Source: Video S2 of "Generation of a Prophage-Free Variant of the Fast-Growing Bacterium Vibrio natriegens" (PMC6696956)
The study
The authors delete two prophage regions (VNP1 and VNP2, viral DNA integrated in the first chromosome) from the fast-growing marine bacterium Vibrio natriegens ATCC 14048, and compare the resulting strains with the wild type under standard and stress conditions.

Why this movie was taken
It is part of the stress tests, following individual cells alongside shaking-flask cultures. Left panel: wild type, carrying both prophages. Right panel: Δvnp12, with both removed. Both grow in microfluidic chambers at 30°C in BHIN (brain heart infusion plus 15 g/l NaCl) with 0.5 µM mitomycin C (MMC), a DNA cross-linking and damaging agent. The image is greyscale, with no fluorescent marker shown; the paper's chamber imaging uses phase contrast, in which cells look dark. The bright borders are the chamber edges. Each panel has its own clock in minutes, running from 0 to 271 (left) and 1 to 272 (right), and its own 5 µm scale bar; the two bars differ slightly in drawn length. Many consecutive frames may be repeats.

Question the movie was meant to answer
How do growth, cell shape and cell integrity behave over time in each strain during exposure to MMC, and do the two strains differ?

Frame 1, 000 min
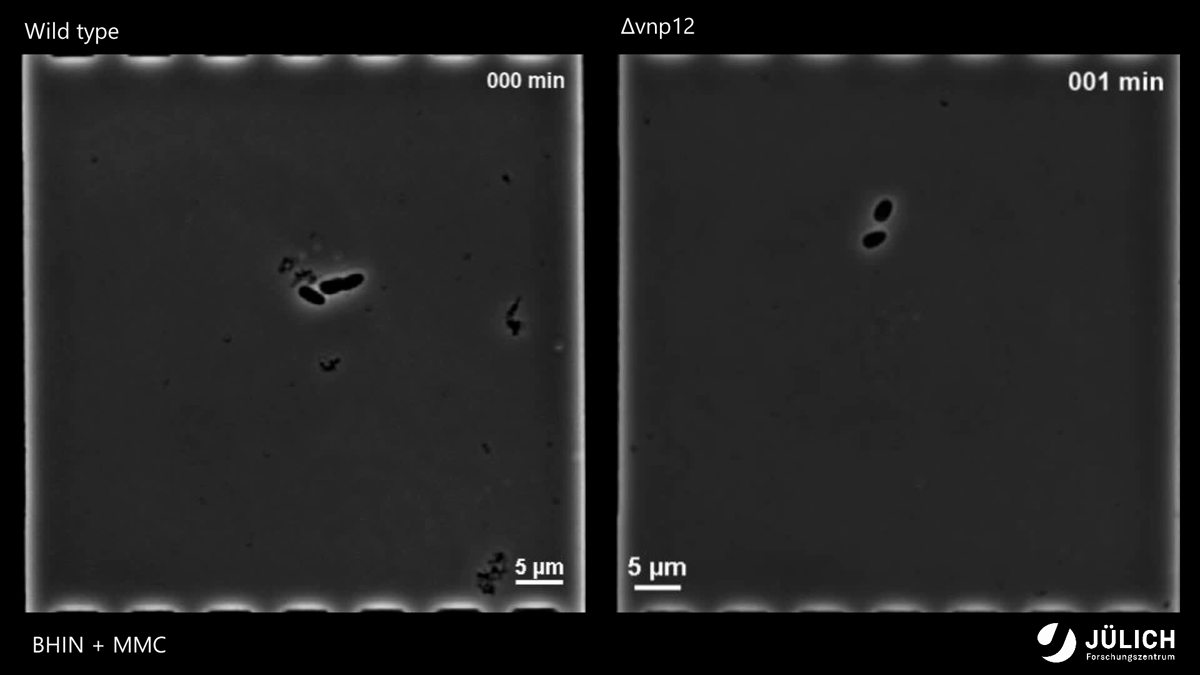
Each chamber holds a founding pair or trio of *Vibrio natriegens*, a Gram-negative marine rod that in rich, salty medium can double in well under half an hour. Growth means elongating the envelope, copying two chromosomes and building a septum at midcell. Mitomycin C attacks this cycle at the DNA: its cross-links stall replication forks. In well-studied bacteria such as *E. coli*, the exposed single-stranded DNA activates RecA, which triggers LexA self-cleavage and the SOS response, so that repair genes switch on and division is held back while the cell keeps elongating. Many prophage repressors are inactivated by the same signal, freeing the virus to replicate and burst its host. The wild type carries both that risk and the DNA damage, while Δvnp12 faces the damage without VNP1 and VNP2, so comparing them can separate the two costs.

At the start, neither strain shows visible harm. The wild type has a short rod touching a cell about 5 µm long, whose midcell waist suggests division under way; Δvnp12 has two plump rods of roughly 2.5 µm, probably recent sisters. All are uniformly phase-dark, as expected of intact, dense cytoplasm. The ragged clumps near the wild-type cells were there already, so they cannot be counted as lysis during this movie.

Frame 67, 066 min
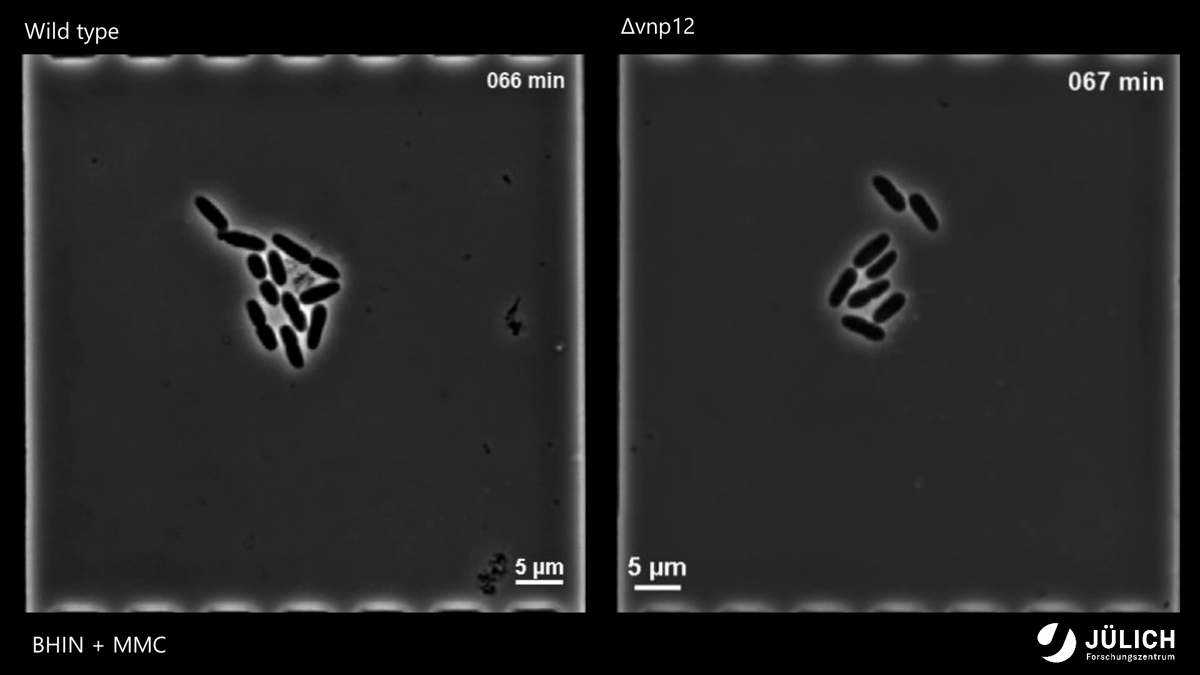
Both strains are still growing and dividing almost as if undamaged. The midcell waist on the long wild-type founder did lead to division: there are three cells by 10 min, six by 32 min and about twelve now. Δvnp12 goes from two to four by 33 min, then eight by 55 min, a generation of roughly 20 to 25 minutes. Because both colonies double at about the same pace, the prophages impose no visible cost yet.

No cell has lysed or turned into a filament, and all remain phase-dark. Rods reach about 4 to 5 µm, still within the range of cells approaching division. Probably, cross-links from this low dose are still few enough to be repaired between divisions, or SOS has not built up enough to stop septation. Even if prophages are already being induced, viral replication and lysis proteins would need time to act.

The wild-type founders moved away and back before settling, by swimming or flow, so individual lineages are uncertain.

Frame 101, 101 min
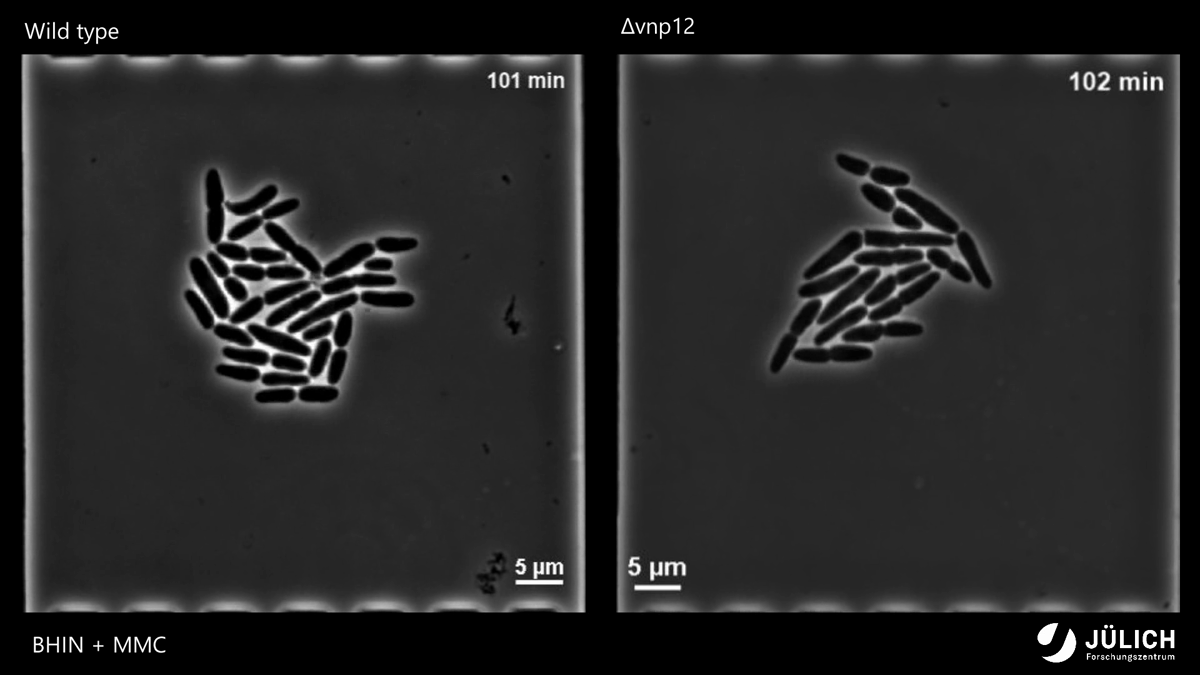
Both colonies are still growing exponentially, but division may be starting to lag behind elongation in some cells. The wild type goes from about twelve cells to roughly 40, and Δvnp12 from eight to about 25, so each makes around 1.6 to 1.7 doublings in 35 min. That keeps the generation time near 20 minutes in both; the wild type's larger colony reflects its head start.

Cell length is now more uneven. Short newborns and waisted, dividing rods lie beside a few cells of about 7 µm in both strains, although faint septa could make a touching pair look like one cell. If these are single cells, SOS inhibition of septation is probably beginning where cross-links have stalled forks, and its presence in Δvnp12 would mean it needs no prophage.

Every cell stays phase-dark, with no lysis and no sign yet of productive prophage induction. The grey material among the wild-type cells predates this interval and is merely being squeezed as they grow around it.

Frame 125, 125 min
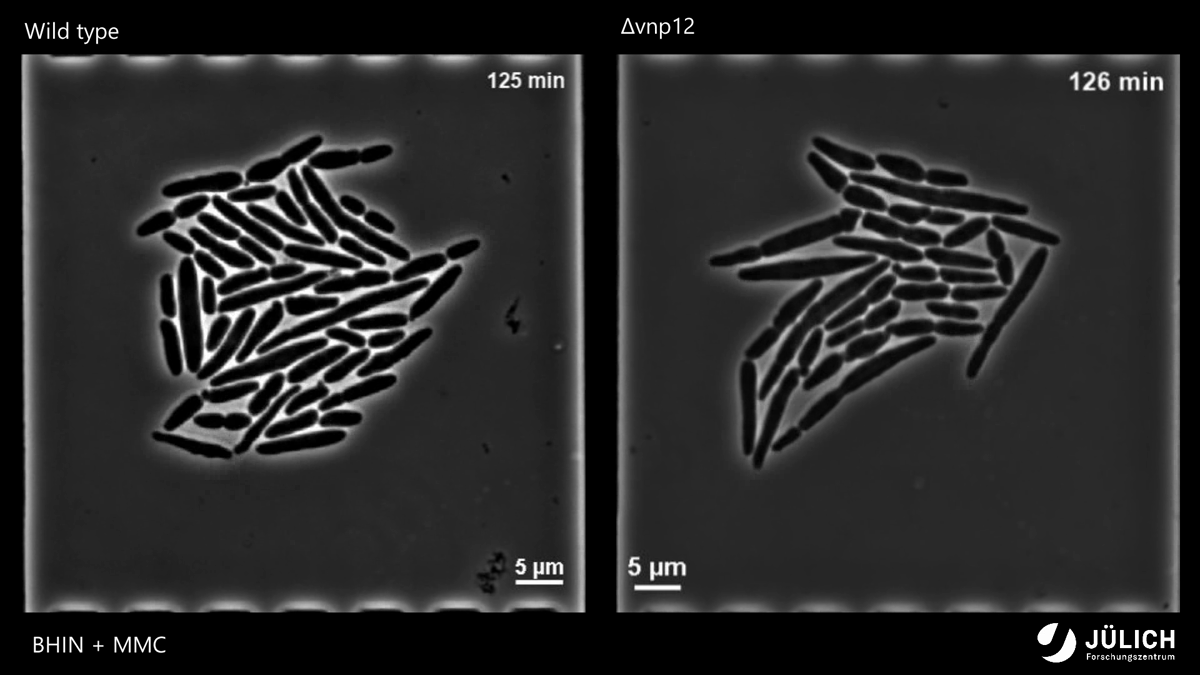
Elongation and division have now come apart in part of each population. Wild type goes from roughly 40 to 60 cells and Δvnp12 from about 25 to 40, short of a full doubling in 24 min, yet both colonies keep spreading quickly. The missing divisions appear as filaments: a wild-type rod at the colony's flank lengthens from about 8 to 12 µm without dividing, while several Δvnp12 cells at the edge reach about 15 µm. This supports the earlier reading that some long forms were single cells.

Short rods still divide beside them, so the arrest is cell by cell, probably reflecting which cells carry unrepaired cross-links. In *E. coli*, SOS-induced SulA blocks FtsZ ring assembly while wall synthesis continues; a similar checkpoint probably acts here. Filamentation without VNP1 and VNP2 points to a host response.

Some wild-type cells look thin and tapered, but I see no clear lysis in either strain, so productive prophage induction remains undetected.

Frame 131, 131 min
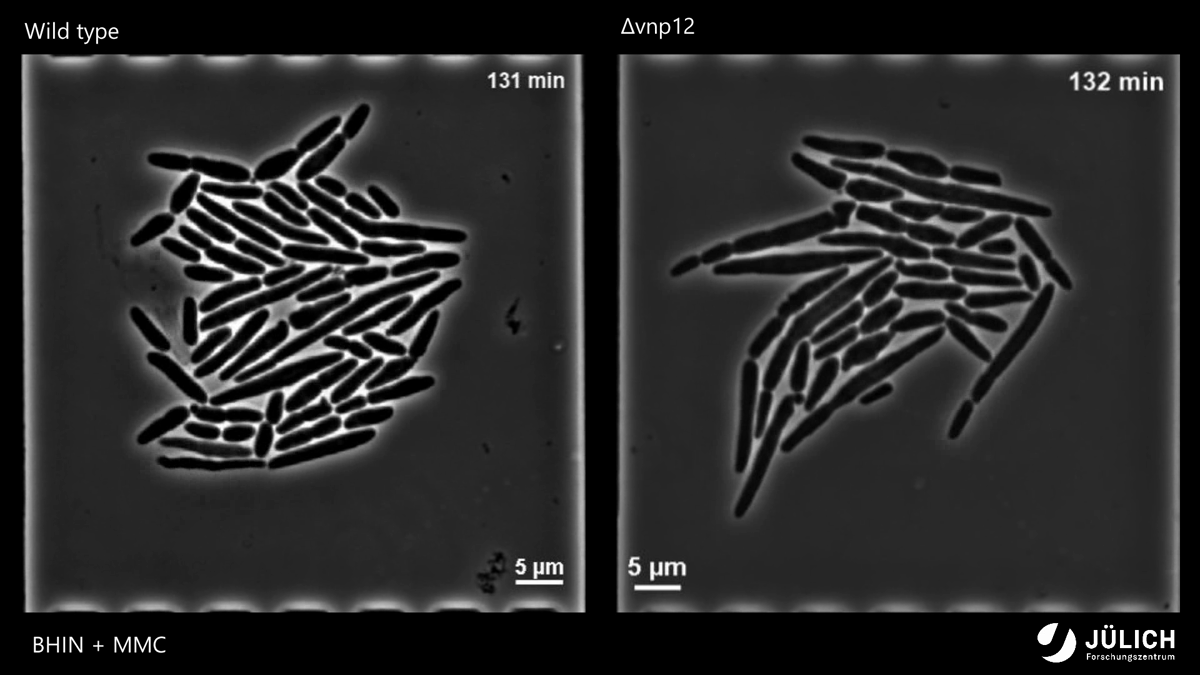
The wild type now loses its first cell to clear lysis. The filament that had grown to about 12 µm at the colony's flank is intact and phase-dark at 127 min but gone by 129 min, leaving a grey haze and fine debris, with its two outer neighbours displaced. Residue in place argues against swimming away; the envelope probably failed suddenly and spilled its cytoplasm. By 131 min a thin, tapered wild-type cell at the lower edge has also turned grey. It may be losing dense contents while its outline persists, but the bright halos of the cells pressed along both its sides could also make so thin a cell look paler.

Continued elongation followed by abrupt rupture fits prophage induction. In well-studied phages, holins accumulate harmlessly, then permeabilize the membrane and let endolysin reach the wall. Damage-related envelope failure remains possible, since no virions are visible.

Δvnp12 shows no lysis. Its long flank filament instead pinches off a short rod near one pole, so the division block is not absolute. In *E. coli*, such polar divisions can restore short cells, but recovery here is unproven.

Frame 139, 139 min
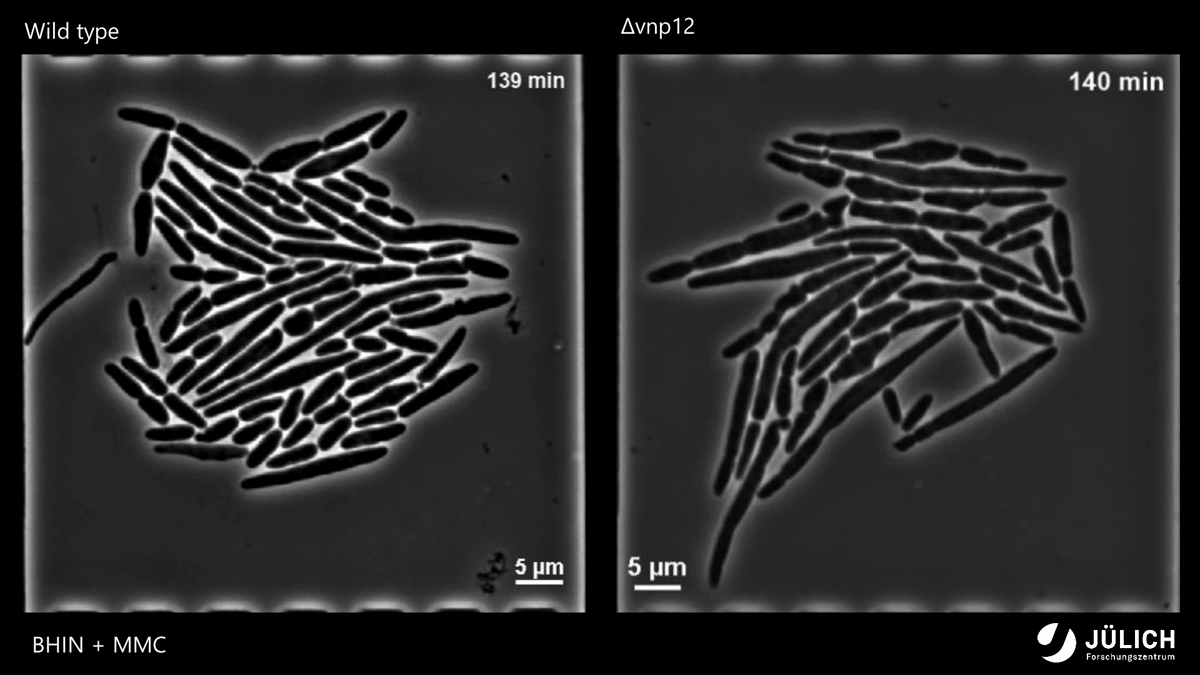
The wild type has not followed its first lysis with a collapse: most cells keep growing, and I see no further rupture. A thin, dark filament of about 11 µm leaves the lower edge whole between 131 and 133 min. By 135 min it lies near the chamber wall, where it reaches about 13 µm, carried there by swimming or flow. Disappearance alone therefore cannot prove lysis; the earlier case still rests on its residue. Once that filament has left its side, the greyish neighbour is nearly as dark as the cells around it, with its outline kept. It stays only slightly paler than they are, so any loss of contents is slight so far.

One wild-type cell inside the colony is rounding into a bulge, perhaps because wall synthesis or wall integrity is failing locally. Lobed, angular cells also form inside crowded wild-type colonies without MMC (Video S1 of the same study), so neither the drug nor a prophage need be the cause.

In Δvnp12, the short polar rod has separated, while its parent filament reaches about 20 µm. Envelope growth thus continues near its normal rate despite scarce division, and every cell remains intact without the prophages.

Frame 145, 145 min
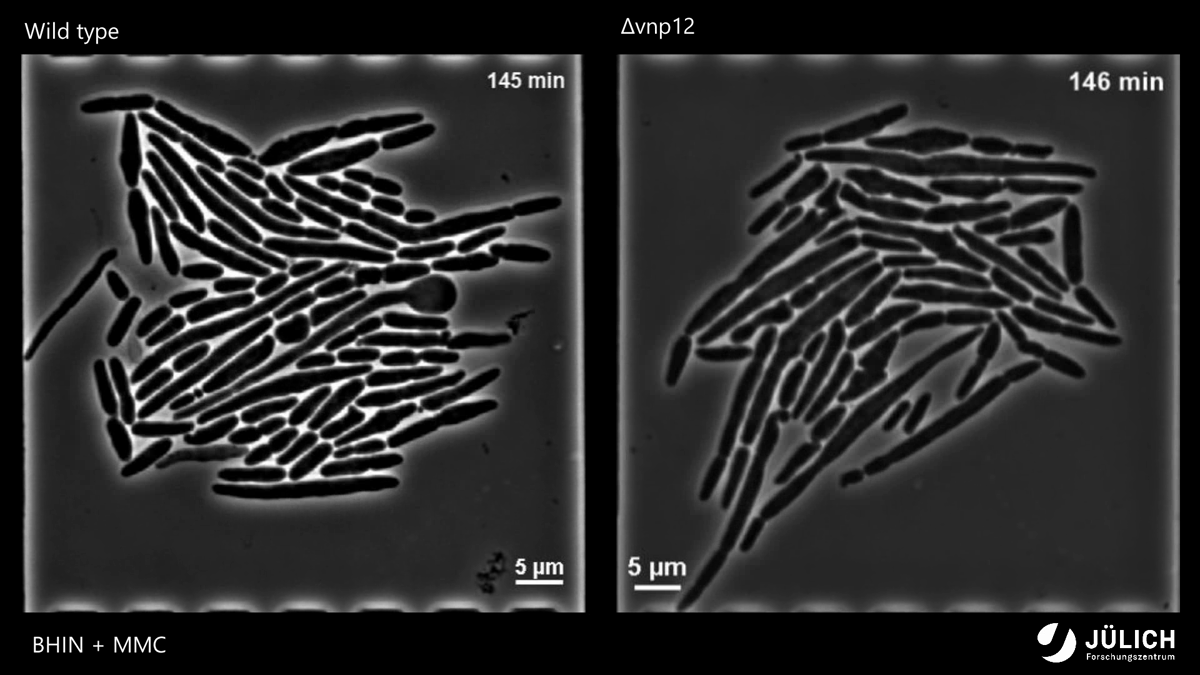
A second wild-type cell is now failing, and this time its envelope is caught giving way. A long cell inside the colony, uniformly dark at 143 min, has by 145 min a balloon about 4 µm across at its outer end, while the attached rod turns grey. Cytoplasm is probably being driven by turgor through a weakened stretch of wall into a membrane-bounded bleb, diluting the cell's contents. A sudden change within two minutes, with no earlier swelling there, fits phage endolysin cutting peptidoglycan after holins open the inner membrane; wall failure from DNA stress alone remains possible. The bleb still holds dense material, so this cell has not fully emptied.

The previously rounded neighbour stays dark and intact, so rounding does not inevitably lead to prompt rupture.

In Δvnp12, filaments keep elongating and short cells pinch off at several ends. One interior cell looks broad and irregular, so distorted shape needs no prophage, but I still see no lysis.

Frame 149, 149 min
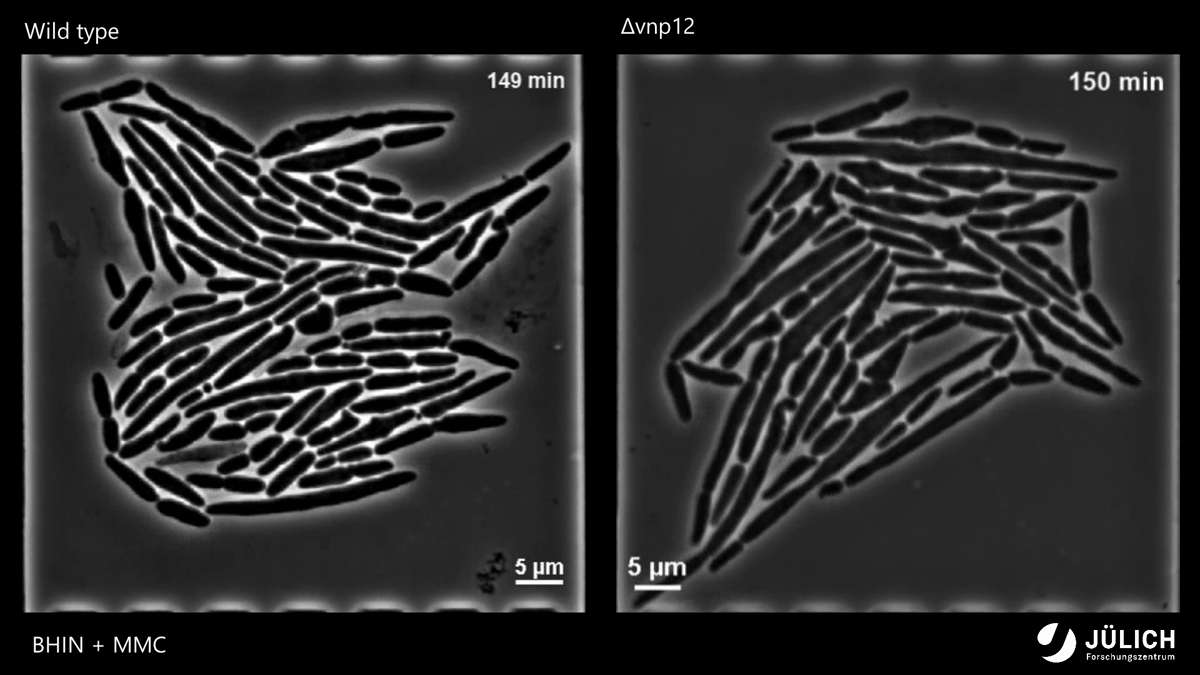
The wild type is now losing cells by complete envelope failure. The ballooned cell bursts within two minutes: at 147 min its bleb and dark rod are gone, leaving a pale track between its neighbours and a grey haze outside the colony. Once the wall is breached, turgor probably tears the exposed membrane and expels the cytoplasm. The filament by the chamber wall also vanishes between 145 and 147 min. Its grey residue makes lysis more likely than another drift, and this quickening loss fits prophages reaching late lysis at different times, though no virus is visible.

The thin cell at the lower edge has been growing steadily paler since about 141 min and is clearly grey by 149 min, with its outline kept. It is probably dying by slow leakage rather than bursting. The rounded cell remains dark and intact.

Δvnp12 filaments keep lengthening, and some cells are misshapen, but none visibly lyses. DNA damage and blocked division alone have therefore not burst these cells so far.

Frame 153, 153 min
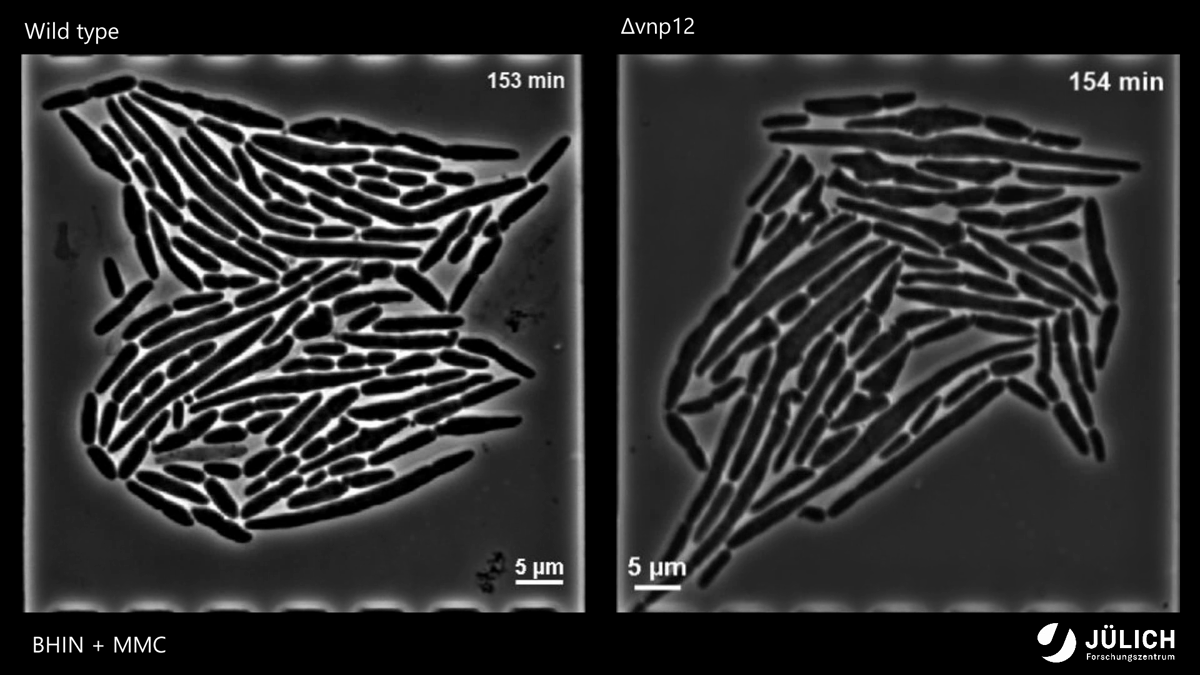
The wild type pauses between visible lyses while survivors keep growing. I see no new rupture from 149 to 153 min, so envelope failure is still asynchronous, as expected if cells pass from DNA damage to possible prophage lysis at different times. The grey cell near the lower edge keeps its outline but does not lengthen as its neighbours do, strengthening the case that it is dead. Its wall evidently holds its shape after dense cytoplasm is lost, unlike the cells that burst. The bulging cell remains dark despite its lobed shape.

The long filament along the lower wild-type edge and the long upper Δvnp12 filament each extend by roughly one-eighth in four minutes, equivalent to doubling in about 23 min if each is one cell. Surviving cells in both strains therefore still build envelope quickly. In Δvnp12, pushing by growing cells swings rods at the flank into a parallel bundle, with no clear lysis.

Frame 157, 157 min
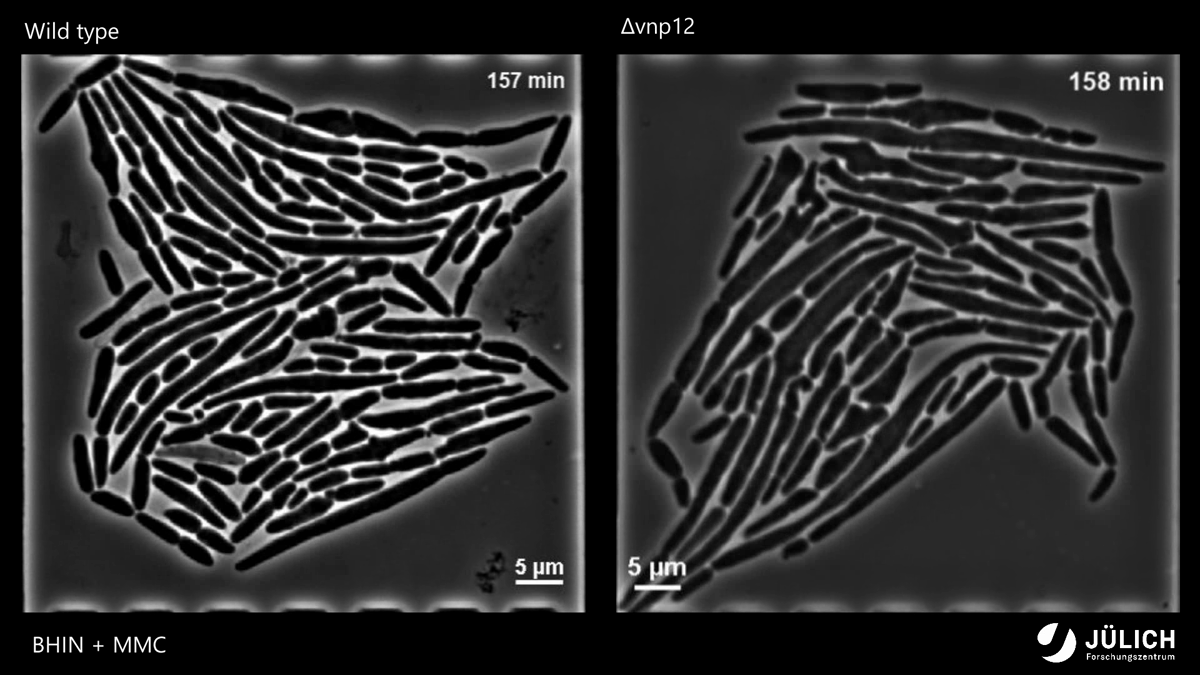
The wild type gets a further reprieve: no new rupture is visible, and the survivors keep converting nutrients into envelope. The long filament along its lower edge lengthens by about 15%, from roughly 25 to 29 µm, if it is one cell. Division also continues in places, as a waisted rod beside the lobed cell separates into two. The lobed cell stays dark, so its wall defect has not become a lethal breach, while the grey ghost persists.

Deeper in the colony, a short wild-type rod is swung around by its neighbours beside a round, dark body about 1 µm across. This may be a minicell from a septum placed too near a pole, probably without a chromosome, but a rounded fragment is also possible.

In Δvnp12, filaments elongate at a similar pace and the colony includes swollen, angular cells, again without clear lysis. A short terminal cell hinges sharply against its neighbour, suggesting their septum is nearly or fully split. Both colonies now press toward chamber edges, so later cell losses there could be exits rather than lysis.

